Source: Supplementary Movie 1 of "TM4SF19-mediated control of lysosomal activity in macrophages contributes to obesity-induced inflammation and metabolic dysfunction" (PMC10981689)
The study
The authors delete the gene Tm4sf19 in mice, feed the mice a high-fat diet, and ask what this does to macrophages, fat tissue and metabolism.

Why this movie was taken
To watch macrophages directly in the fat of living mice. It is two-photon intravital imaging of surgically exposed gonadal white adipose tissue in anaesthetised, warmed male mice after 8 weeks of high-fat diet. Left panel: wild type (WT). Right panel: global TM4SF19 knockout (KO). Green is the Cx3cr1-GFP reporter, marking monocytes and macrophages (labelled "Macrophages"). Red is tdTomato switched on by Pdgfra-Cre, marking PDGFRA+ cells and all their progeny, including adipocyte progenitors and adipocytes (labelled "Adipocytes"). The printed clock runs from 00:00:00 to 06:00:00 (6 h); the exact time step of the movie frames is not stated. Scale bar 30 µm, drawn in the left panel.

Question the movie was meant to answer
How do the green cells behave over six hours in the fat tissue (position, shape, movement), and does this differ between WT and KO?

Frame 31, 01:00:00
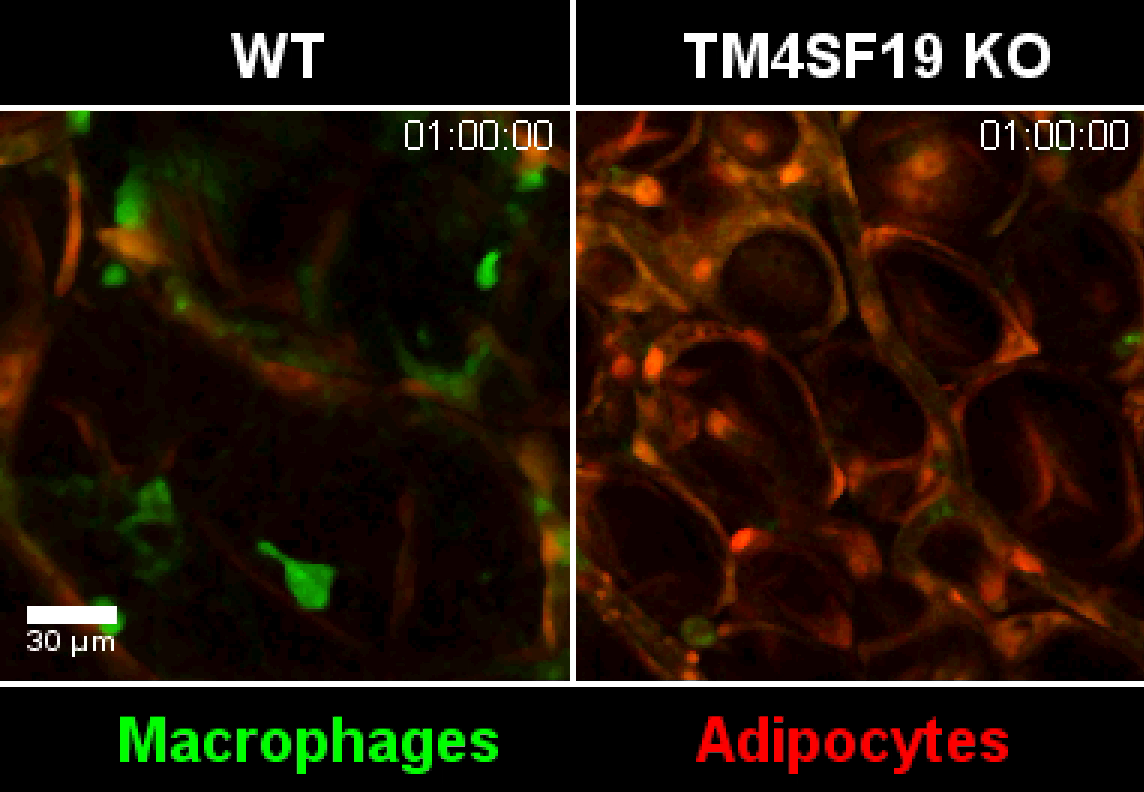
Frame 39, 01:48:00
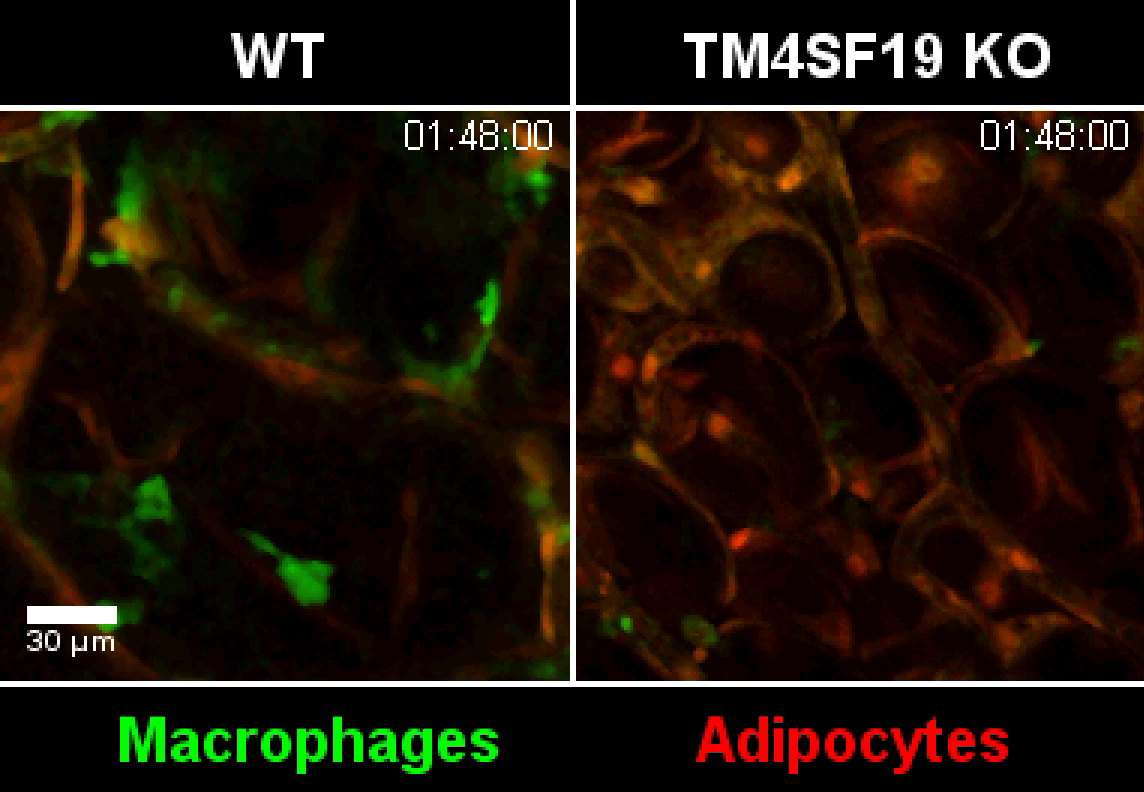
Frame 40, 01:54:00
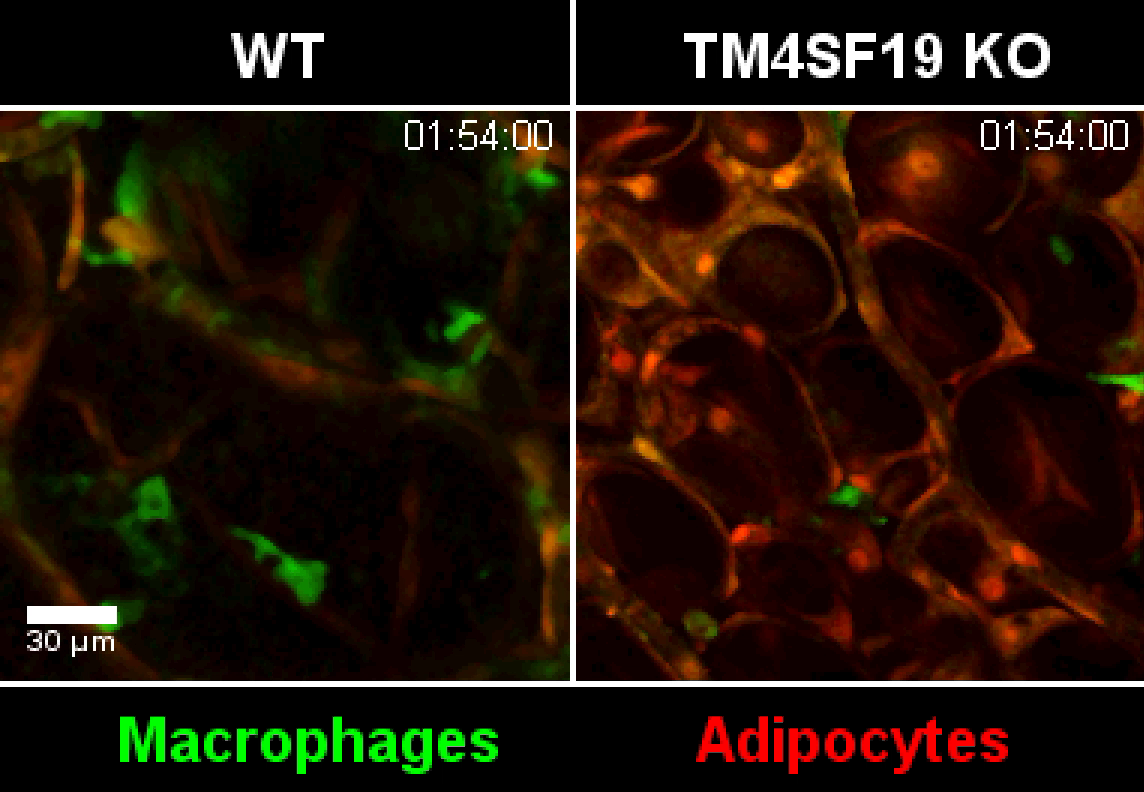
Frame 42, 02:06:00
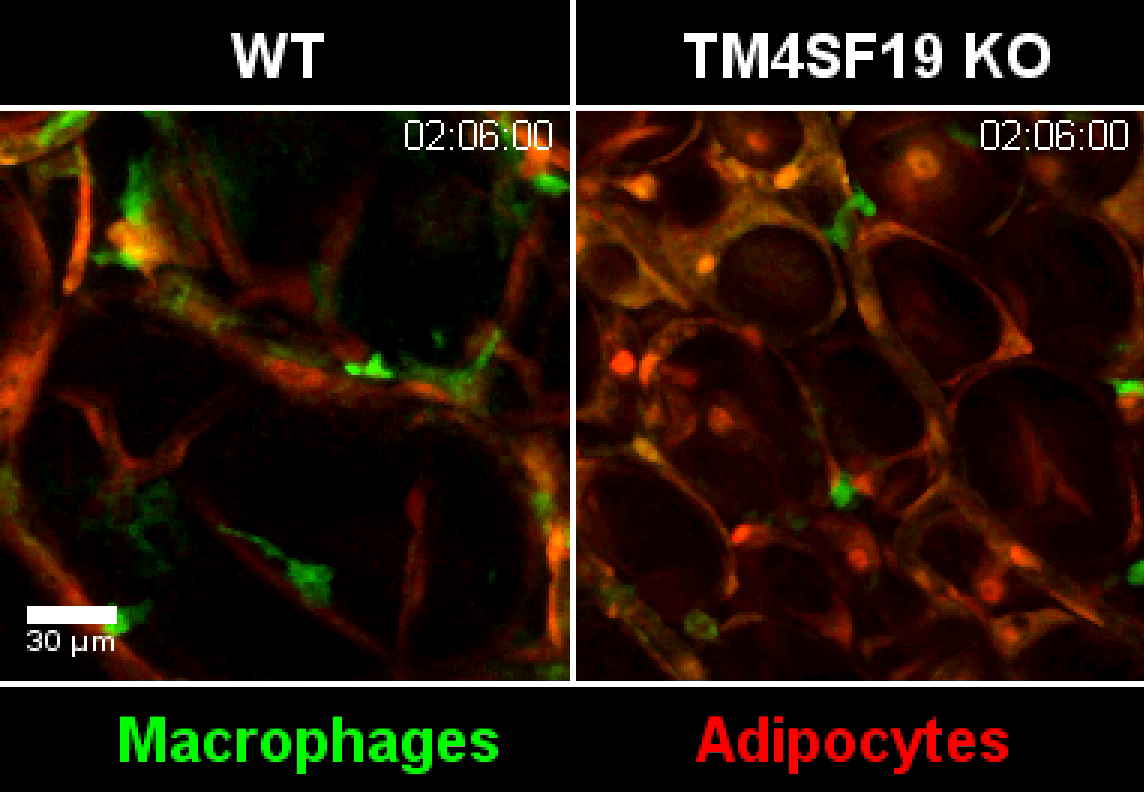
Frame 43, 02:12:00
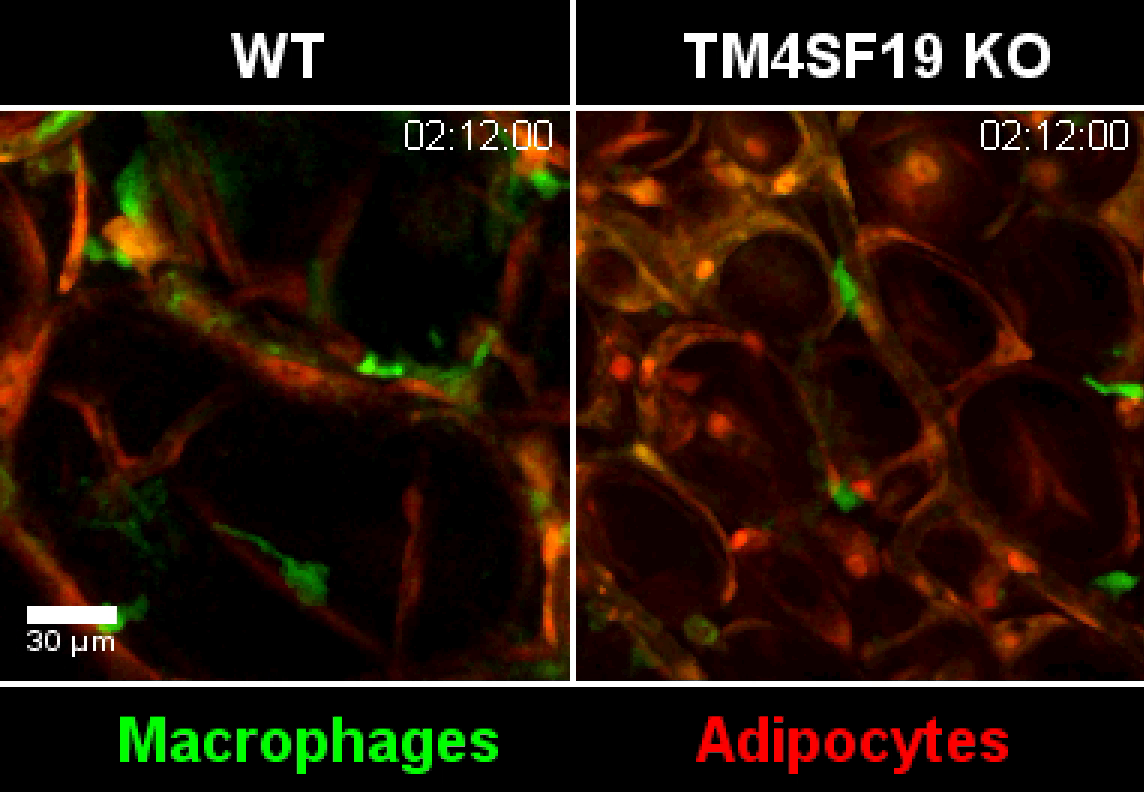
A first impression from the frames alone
Fast cells tend to be the brightest, most compact Cx3cr1-GFP cells, suggesting two cell types. Seen: the WT patroller is brighter and more compact than the settled arm beside it. In KO, the cells that travel far or appear for one frame (02:24-02:30, 03:12-03:42) are among the brightest, while lacy, ring-like and some resting cells are dim. The isolated WT macrophage is an exception, bright but anchored. Known: non-classical monocytes express high Cx3cr1, and many tissue macrophages express less. Inference: the travelling cells may be Cx3cr1-high monocytes and the anchored ones macrophages, so a KO 'migration' gain could reflect more monocytes in view rather than faster macrophages. Compact cells also concentrate their GFP, and flat cells leave the plane more, so brightness is not clean evidence of identity.

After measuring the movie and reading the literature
Bright fat macrophages are not reliably the fast ones
A few eye-catching bright immune cells in two films of mouse fat move fast, but among the cells we could track brightness did not clearly predict speed, so the film cannot sort them into fast monocytes and slow macrophages.

What cannot be tested comes first: no cell here carries a subset label, no z-stack is supplied and no vessel dye is shown. Whether any green cell is a monocyte or a macrophage is therefore unknown. What can be asked is whether brighter cells move faster.

The reader's examples are real. The WT cell running along the adipocyte border is about two to four times brighter than the settled arm beside it, and two KO cells, one in the corridor and one entering from the right, are bright while they travel.

They do not make a dependable rule. In the KO field, fast tracks number 6 of 15 in the brighter half and 5 of 15 in the dimmer half. In WT they number 3 of 21 and 0 of 22, but all three lie on the path of the one patroller. Speed and brightness are unrelated step by step (rho 0.02 and 0.06). By eye, a dim KO cell ranges over 49 µm while a bright one stays beside a strand for over two hours. Movers are not more compact. Only 2 of 63 one-frame detections are unusually bright. Movie 2 shows no positive relation.

Some measurements go the reader's way. Brighter tracks cover a wider range in WT (rho 0.52) and perhaps in KO (0.36, p=0.053). Longer tracks also have larger ranges. With length controlled, the link stays in WT (0.47) but not significantly without the patroller (0.24, p=0.14) or in KO (0.32, p=0.09); in fixed 18-minute windows none is significant. Power is low, 44% for a twofold difference, so a modest link survives. The corridor cell staying bright while it pauses fits a stable trait.

Brightness is a poor readout here: an anchored WT cell fades from 153 to 11, both panels jump in plane or display, and bright cells clip. That focus and salience explain the impression is my inference.

The paper does not plot GFP against speed. It weakens the proposed consequence: monocyte shares differ little between genotypes, and KO velocities rise across the distribution. Nuclei counts are not the imaged field, so this is not proof.

The nearest paper I opened measured this relation in muscle venules and found GFP-low monocytes faster, the reverse. Motile round and sessile spread GFP cells are already described in liver. Nothing new is established: a handful of true examples in one field per genotype, and no support for reading cell type from brightness.

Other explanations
1. Two cell types, Cx3cr1-high motile monocytes and dimmer anchored macrophages (about 15%). For: the patroller and corridor cell stay bright over many frames; the corridor cell remains at 171-204 while nearly stationary at frames 60-63, as a stable cell trait predicts; positive range correlations. Against: KO counts 6 of 15 and 5 of 15, bright anchored and dim travelling cells, Movie 2 sign. Needed test, a subset label, is absent.

2. One type switching state, with contracted moving cells concentrating GFP (about 8%). For: within-track rho of speed with integrated GFP 0.22 in KO. Against: the same measure is 0.04 in WT, movers are not more compact, and no switch was verified by eye.

3. KO migration gain explained by more monocytes in view (about 5%). Against: monocytes are a similar share of all nuclei in WT and KO on high-fat diet (Fig 3E, n=2 mice) and roughly 12% against 17% of the monocyte-macrophage pool (Fig S4F, read from the plot); KO velocities in Fig 5I rise as a whole (lower edge about 0.3 against 0.05 µm/min) rather than by a small fast tail. For: the small S4F rise, and nuclei composition need not match the imaged field.

4. Bright movers are inside vessels. Untestable in Movie 1; no vessel dye is shown.

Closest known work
Nearest: PMC7662115 (opened). Same Cx3cr1-GFP reporter, intensity directly correlated with track speed in vivo; GFP-low extravasating monocytes were faster than GFP-high patrolling ones, the opposite sign, in cremaster venules.

PMC4072804 (opened). Liver granulomas: round GFP+ cells crawl in sinusoids while process-bearing macrophage-like GFP+ cells are sessile. Same motile-round and sessile-spread contrast; the passages read use shape and place, not intensity.

PMC5742122, PMC8485030, PMC11119841: seen in search listings only, not opened.

Left as new: nothing established. Relating GFP level to speed in obese fat did not come up in my searches, but here the relation is not demonstrated.

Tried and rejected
Thresholds of 40-45 missed dim cells; lowered to 28 with watershed and half-max outlines. Automatic linking breaks tracks and jitters on clusters; only four KO tracks were checked by eye. Following the patroller from frame 30 locked on to a corner blob until frame 36; those frames were dropped. Panel-wide saturation was dominated by clock and scale bar, so not used. The KO ring-cell box is contaminated by neighbouring structures and was not used. Restricting to brighter, longer or non-edge tracks left the KO speed correlation at 0.01-0.22, all p>0.28; in WT non-edge tracks net speed gives 0.38, p=0.026 with the patroller included. Positive control: the pipeline recovers the patroller as bright and fast. My earlier statement of four dim KO movers was wrong; it is three of the eight dimmest tracks.

